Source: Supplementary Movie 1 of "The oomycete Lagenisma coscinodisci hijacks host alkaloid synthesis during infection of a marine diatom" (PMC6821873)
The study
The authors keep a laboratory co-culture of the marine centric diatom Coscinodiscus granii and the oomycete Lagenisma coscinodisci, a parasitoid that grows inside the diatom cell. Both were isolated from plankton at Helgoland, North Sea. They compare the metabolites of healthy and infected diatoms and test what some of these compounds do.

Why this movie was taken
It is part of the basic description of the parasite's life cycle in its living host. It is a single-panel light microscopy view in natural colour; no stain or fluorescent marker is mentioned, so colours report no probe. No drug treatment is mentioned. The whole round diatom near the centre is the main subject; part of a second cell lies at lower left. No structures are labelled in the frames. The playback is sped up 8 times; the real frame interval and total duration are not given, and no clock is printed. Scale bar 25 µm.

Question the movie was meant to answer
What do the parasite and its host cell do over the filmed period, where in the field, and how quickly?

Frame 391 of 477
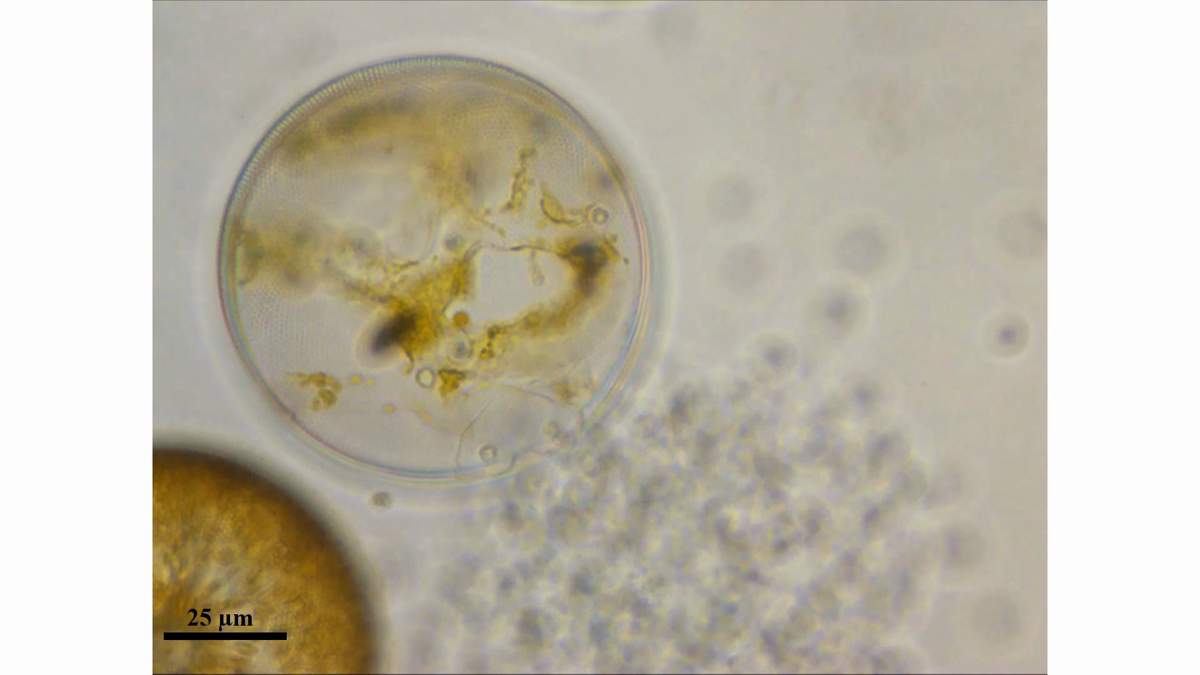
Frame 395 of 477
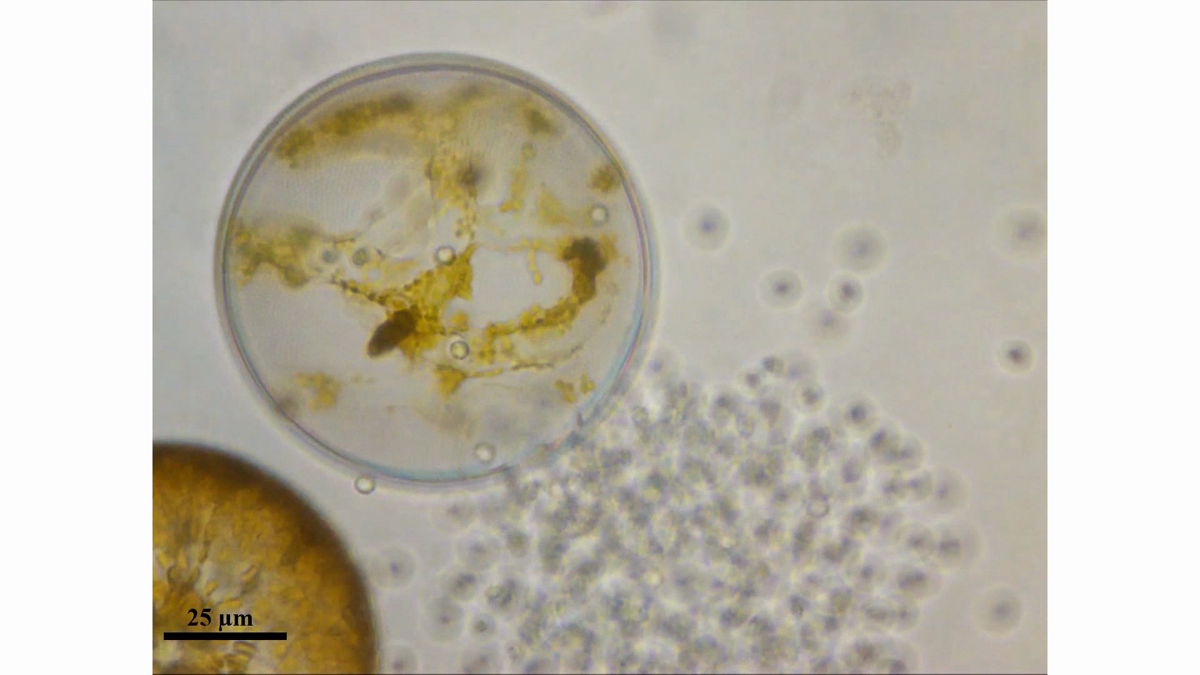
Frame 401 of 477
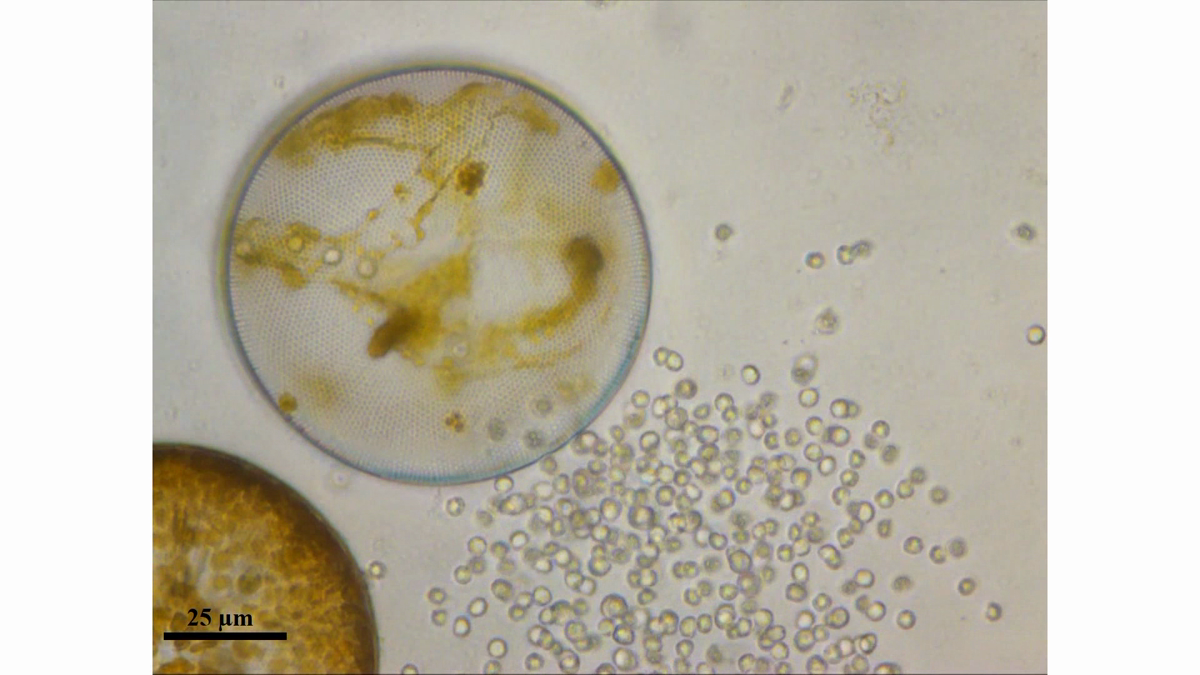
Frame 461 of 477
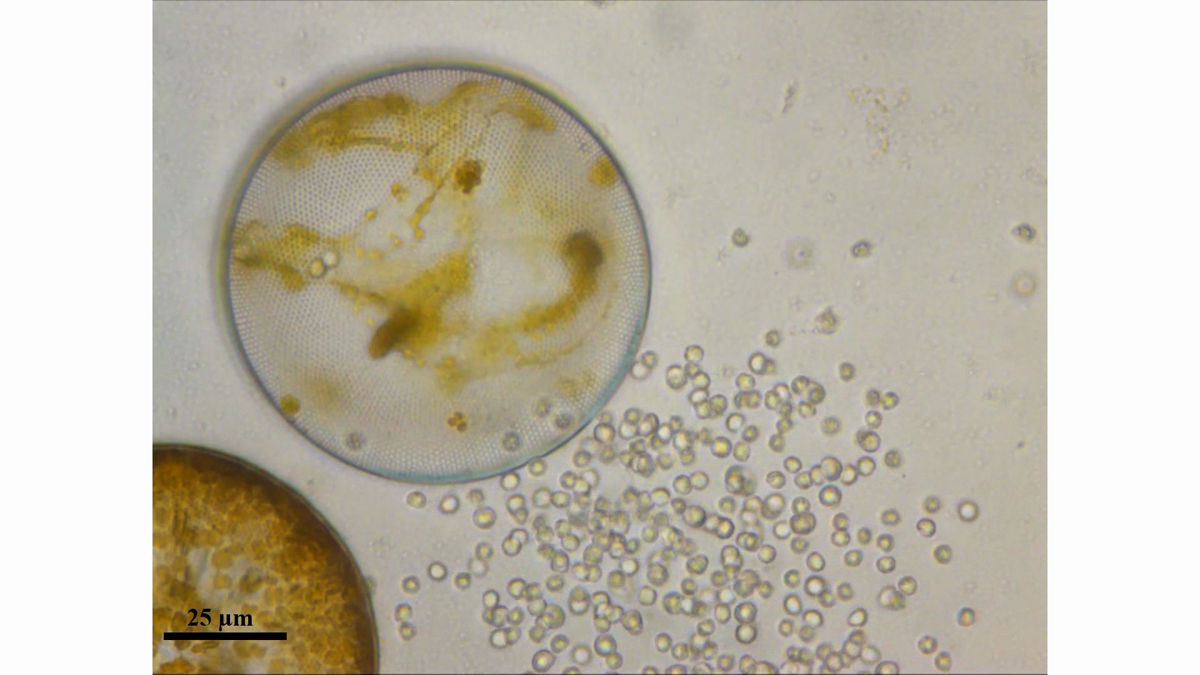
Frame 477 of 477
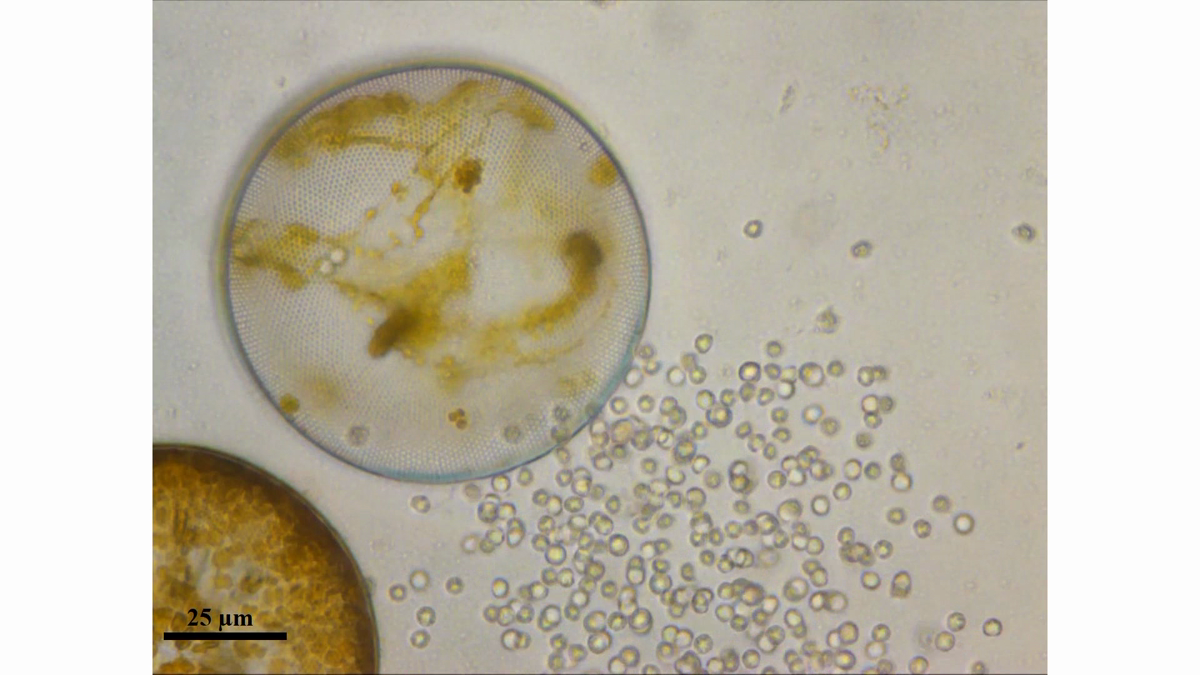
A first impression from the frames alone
Spores mix actively but the swarm hardly expands. Seen: by 401 the dense core near the exit (clear at 150-260) has dissolved into separate spores. Spores change neighbours faster than at 228-270 in similarly averaged frames, and at least one outlier swims a loop. Yet the measured width grows only from about 115 to 124 µm. Established: freely swimming zoospores normally leave a release site. Inference: something confines them, such as a thin mucilage matrix, tight circular swimming near the glass, or mutual attraction. This would be a distinct stage between discharge and dispersal. Immature flagella alone explain slow spreading but fit the mixing less well.

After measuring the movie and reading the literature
Slow random jostling can explain lingering spore cloud
In the one movie available, parasite spores released from a dead diatom keep changing neighbours while their cloud stays nearly the same size, and the tracked spores move in such short, random steps that a cloud this large would barely widen anyway, so nothing needs to be holding them in.

Some limits come first. This is 1 swarm in 1 movie, with no clock, an out-of-focus gap (313-395) and a cut lower edge. The width comparison cannot by itself refute confinement, because a swarm that did not move at all would also fit. The case against a cage rests on tracks, which may favour slow spores.

The parasite discharges its spores into a heap beside the emptied diatom. The first reader saw that late in the movie the heap has loosened and spores change places, yet the swarm hardly grows, and proposed that something holds them in. The pattern is largely there. The need for confinement is not.

The central 95% of spores spanned 76 µm at frames 216-226, 90 µm at 289-299, 100 µm at 401-406 and 102 µm at the end. Mixing is somewhat faster: image correlation two frames apart falls from 0.69 to 0.58 in averaged frames and from about 0.59 to 0.43 in sharp ones, while a static patch stays at 0.965 or above. Tracks show a 20-25% rise under the main linking limit, but little or none under a looser one. A typical step is about half a micrometre per frame, so 'active' overstates it, although loops shorter than a frame would be missed.

The reader's own refuting test was then run. In 161 long tracks at 407-451 and 107 at 453-477, displacement grows nearly in proportion to time, in the whole swarm and in its outer zone (80 and 63 tracks). The same pipeline flags a simulated cage of one chosen strength. There is no consistent circling and no inward drift. Measured random steps predict a final width of 100-101 µm; 102±6.5 was observed. Only diffusion several times higher would have shown. At least 2 spores also leave.

Earlier growth (14 µm between 216-226 and 289-299) exceeds the 2-4 µm expected from random steps. That hints at an outward-driven phase, but new spores were still arriving, linking may underestimate motion, and the late rim drift (0.035±0.022) is not clearly below that at 271-299 (0.027±0.020).

The cause of the slowness is untested. The source text mentions only release within seconds; Fig. 1 and the supplements searched do not describe the swarm. The nearest opened paper, PMC6286980, already records spores lingering as cysts at the exit in related parasites. What is left is a measurement of one swarm: a mostly ordinary consequence of slow random motion.

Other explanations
1. Mucilage or gel cage. FOR: slow motion; edge drift about zero at 407-451; width also fits zero spreading. AGAINST: no plateau in 161 and 107 long tracks; at least 2 spores leave. A soft or swarm-sized envelope acting beyond about 4 µm is not excluded. Probability 0.1.

2. Mutual attraction or inward bias. FOR: Phytophthora zoospores can aggregate. AGAINST: outer drift not inward (-0.004±0.014, then +0.035±0.022), width does not shrink, core dissolves. A weak pull balancing diffusion is not excluded. Probability 0.05.

3. Tight circling near the glass. FOR: one looping outlier reported by the first reader and double images. AGAINST: no persistent anticorrelation or consistent turning sense, exponent about 1. Loops shorter than a frame or of mixed handedness are invisible. Probability 0.1 as contributor.

4. Loss through the cut-off edge hides growth. FOR: bottom is cut; at least 2 spores leave elsewhere; detections 240 to 231. AGAINST: that fall is small. Flux across the bottom was not measured. Probability 0.15 as minor contributor.

5. Changed time base or averaging explains faster mixing. FOR: averaged and sharp sections alternate; no clock. AGAINST: correlation falls in both kinds. Not excluded.

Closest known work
NEAREST OPENED: PMC6286980 (by passages), marine diatom oomycetes. It contrasts direct discharge with taxa whose primary spores encyst at the mouth of the discharge tube, so spores lingering at the exit are a known class. Differs: other taxa, cysts instead of moving spores, no motion measured. What is left as new is only the per-frame motion and width of 1 Lagenisma swarm.
PMC6821873 (source, by passages): same movie; reports release only.
PMC11554144 (by passages): Phytophthora run-and-tumble swimming; model run speed 114 µm/s for P. infestans. Differs: free swimming, no post-discharge swarm.
PMC7409359 (by passages): K+-induced aggregation over about 15 min. Differs: active condensation, not seen here.
PMC11644330 (by passages): same host-parasite pair; matched passage covers inoculation only.
From memory, not opened and not found by search: 1970s Schnepf, Deichgräber and Drebes papers on Lagenisma primary zoospores and encystment. A lead only; it could make a sluggish primary-spore stage already known.

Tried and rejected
Texture mask for width: gave the same stall but depends on focus; replaced by detections. Ring-template detectors: too many false hits; replaced by the yellow-centre detector, which misses dark out-of-focus spores. Sparse-periphery tracking suggested a plateau at 407-451 (3.32 to 4.06 µm², lags 4 to 8) and 453-477 (4.47 to 5.79), but the 407-451 and other sets could include a static debris particle and the isolation filter selects tracks; fixed long tracks without debris show no plateau. Linking at 25 px set aside as probable mislinks. The 95th-percentile radius was not used: its zero-motion baseline disagreed with observation by about 5 µm. The linker is reliable up to about 2 µm² per frame in simulation and underestimates faster motion. Papers on Lagenisma primary spores searched for and not found.

